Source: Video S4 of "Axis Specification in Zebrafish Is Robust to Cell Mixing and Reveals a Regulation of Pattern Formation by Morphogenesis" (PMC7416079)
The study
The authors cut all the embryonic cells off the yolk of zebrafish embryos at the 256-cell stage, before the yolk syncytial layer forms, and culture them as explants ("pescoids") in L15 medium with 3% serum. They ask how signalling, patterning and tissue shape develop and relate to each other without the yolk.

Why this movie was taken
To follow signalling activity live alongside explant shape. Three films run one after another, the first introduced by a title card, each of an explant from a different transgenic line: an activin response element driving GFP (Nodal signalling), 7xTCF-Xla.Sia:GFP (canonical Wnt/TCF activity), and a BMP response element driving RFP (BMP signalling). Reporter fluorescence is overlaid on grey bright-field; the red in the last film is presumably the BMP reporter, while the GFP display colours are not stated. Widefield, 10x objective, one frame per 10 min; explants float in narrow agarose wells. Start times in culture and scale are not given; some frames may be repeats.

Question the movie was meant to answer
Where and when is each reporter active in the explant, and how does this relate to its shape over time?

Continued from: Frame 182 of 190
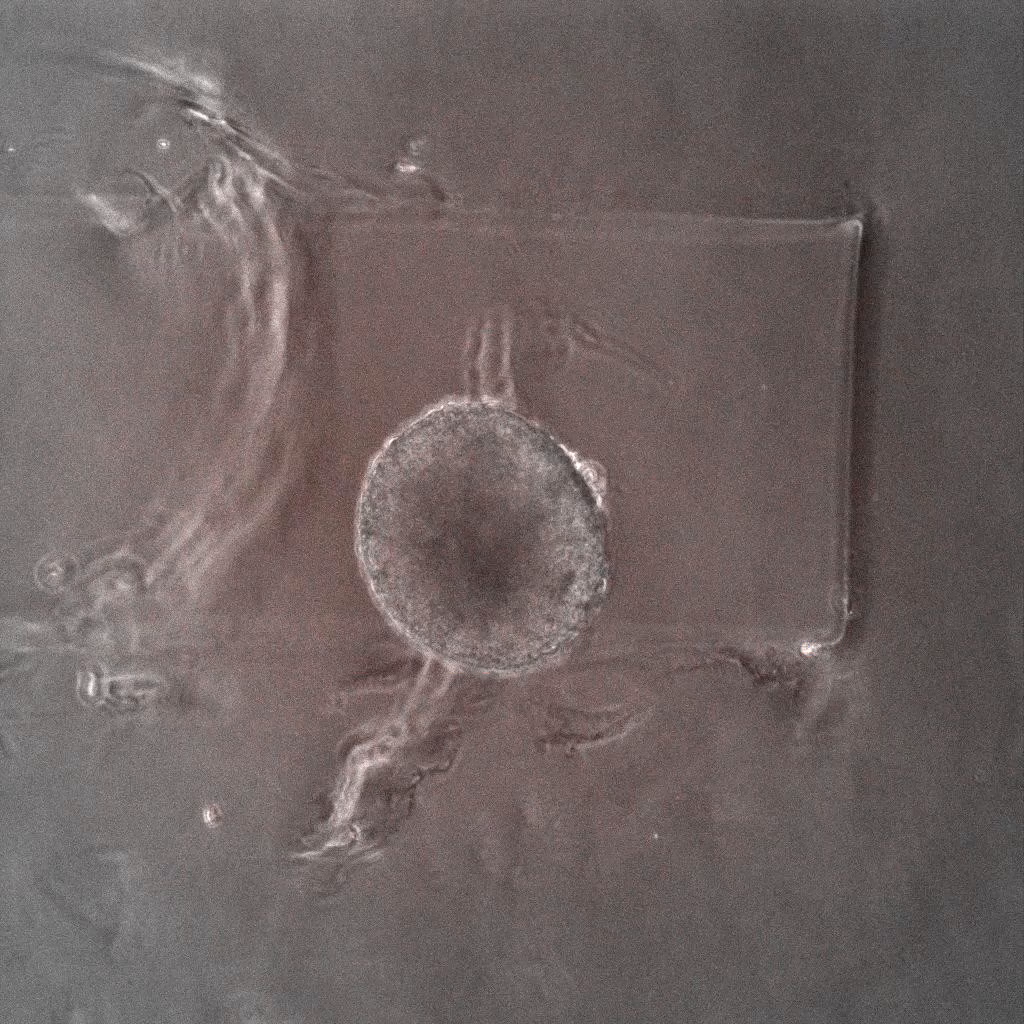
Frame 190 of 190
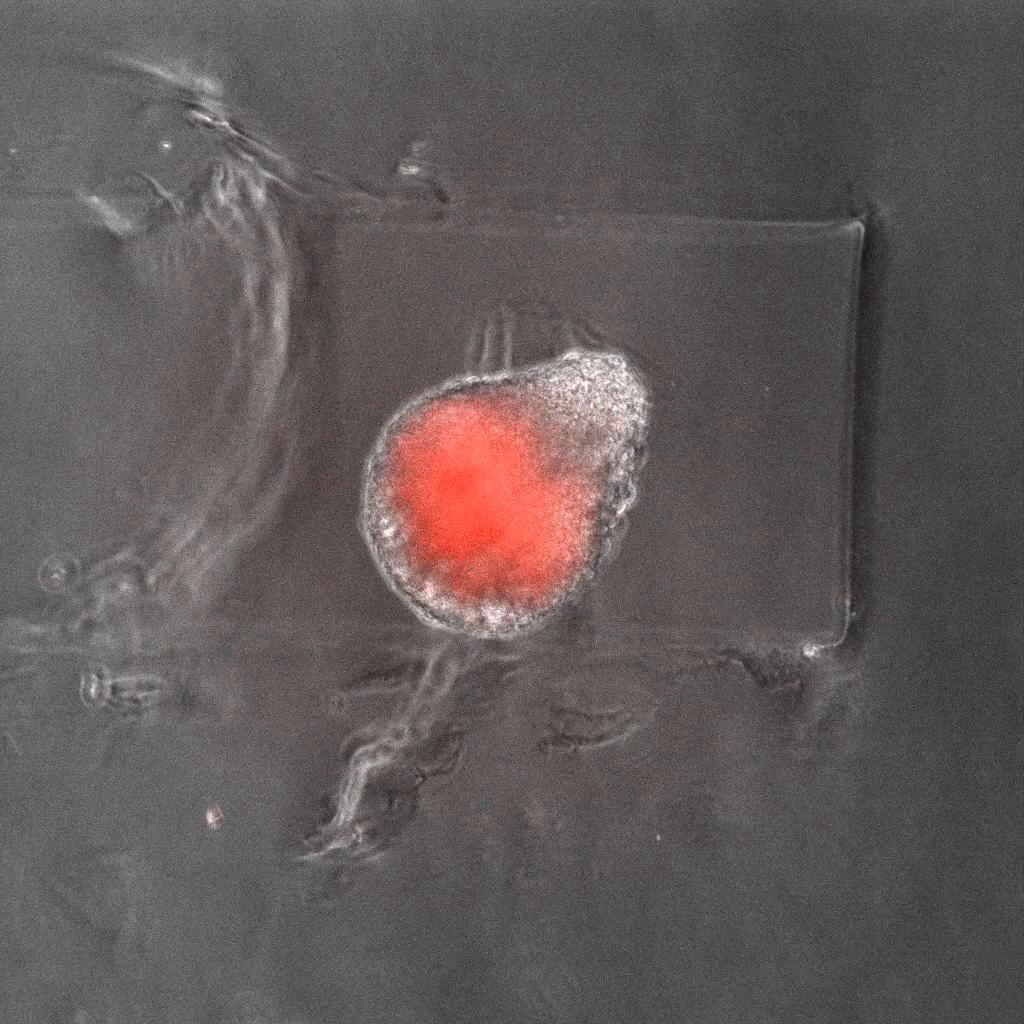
The explant has set up a BMP-active body and a BMP-poor outgrowth without any yolk. RFP from the BMP response element rises above the medium in the body by frame 184, patchily at first, and keeps brightening, while the shoulder with the clear surface cells stays at the level of the medium. That shoulder bulges by 188, becomes a lobe by 189 and lengthens by 190. Even then the lobe carries only about 5-10% of the body's RFP. The rise is real: the medium's tint falls over the same frames, so overall display gain did not create it.

In similar explants, Nodal induces Chordin, which with Noggin1 restricts BMP signalling where mesendoderm forms; excess BMP blocks elongation, whereas reducing BMP does not (PMC10911127). A low-BMP zone may therefore permit this lobe to extend, although no antagonist is seen here and order is not cause. The lobe is roughly a third as wide as the body, so thinness alone should leave far more RFP than this. Cells that turned off BMP early, or RFP not yet matured, could also give low signal, and rolling may exaggerate the apparent speed of growth.

By shape, BMP output opposes the Nodal-labelled outgrowth and overlaps Wnt activity in the body, but these are separate explants.

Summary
Blastoderm cells removed from the yolk close into a sealed ball, keep cleaving, loosen, then polarise and push out a lobe using maternal determinants and their own signals. Times below are intervals at 10 min per frame, assuming no repeats; culture age is unknown.

In the Nodal explant, the sphere loses its roundness from about frame 38 and stays slightly flattened. A fluorescent streak at 41 lasts one frame and is probably debris. Lasting activin-response-element GFP appears on one side by frame 53, about 80 min before the neighbouring corner loosens (60-61) and a notch marks off a lobe (63). GFP reaches the lobe tip at 64 and the adjacent half of the body by 79.

In the Wnt explant, diffuse 7xTCF signal already fills the sphere (105). The body spreads by about 30% in area (116-127) with little net change in total GFP, then contracts. GFP shifts to one side from about 135, total GFP rises by about a quarter (137-149), and a nub appears at 146. Apparent lengthening at 152 is mostly rolling.

In the BMP explant, RFP is undetectable at 182 and rises in the body from 184, but not in the shoulder that bulges at 188 and becomes a lobe. Convergent extension and Chordin-like antagonism are plausible causes, but neither is seen.

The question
The movie answers this partly. Nodal response is one-sided from its first lasting appearance and later occupies the lobe tip and adjacent body (53-79). Wnt signal starts diffuse, then becomes strongest from the body's core into the lobe's base (105, 135-156). BMP response fills the body, while the lobe holds only about 5-10% of the body's RFP (184-190). In all three films reporter asymmetry is visible before the sustained outgrowth, by about 80 min for Nodal, 110 min for Wnt and 40 min for BMP. Milder loosening or spreading comes earlier still, before visible asymmetry, in the Nodal and Wnt films.

True onset, cause and overlap remain unresolved: reporters lag signalling, each was filmed in one separate explant, and widefield blurs depth. Lobe brightness depends on its thinness, which may explain most of its lower Wnt signal but not its low BMP signal.

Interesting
1. The shoulder that lacks BMP output is visible about 40 min before it bulges (184-188). I am fairly sure of the pattern and unsure of the mechanism. In similar explants, Nodal-dependent Chordin and Noggin1 restrict BMP, excess BMP blocks elongation and lowering BMP does not (PMC10911127). The open question is timing: image Nodal and BMP reporters together in one explant, with pSmad1/5 and *chordin* staining at the first gap.

2. The half opposite the Wnt-active side becomes pale and mottled beneath a loosely fitting surface layer (131-156). Similar explants form a fluid cavity typically opposite the extension, shown with dextran (PMC7190352), so I am fairly sure this is its position, though no fluid is marked here. Drain or inflate the cavity and ask whether the lobe still forms opposite it.

3. The Wnt explant carries diffuse GFP while still round, and its total stays within about 10% through frame 137 despite the change of shape. This fits a stable, inherited pool better than rising early Wnt activity; I am moderately sure. Background or balanced turnover could mimic it. Compare maternal with paternal transgene inheritance and non-transgenic explants, and image a destabilised reporter.

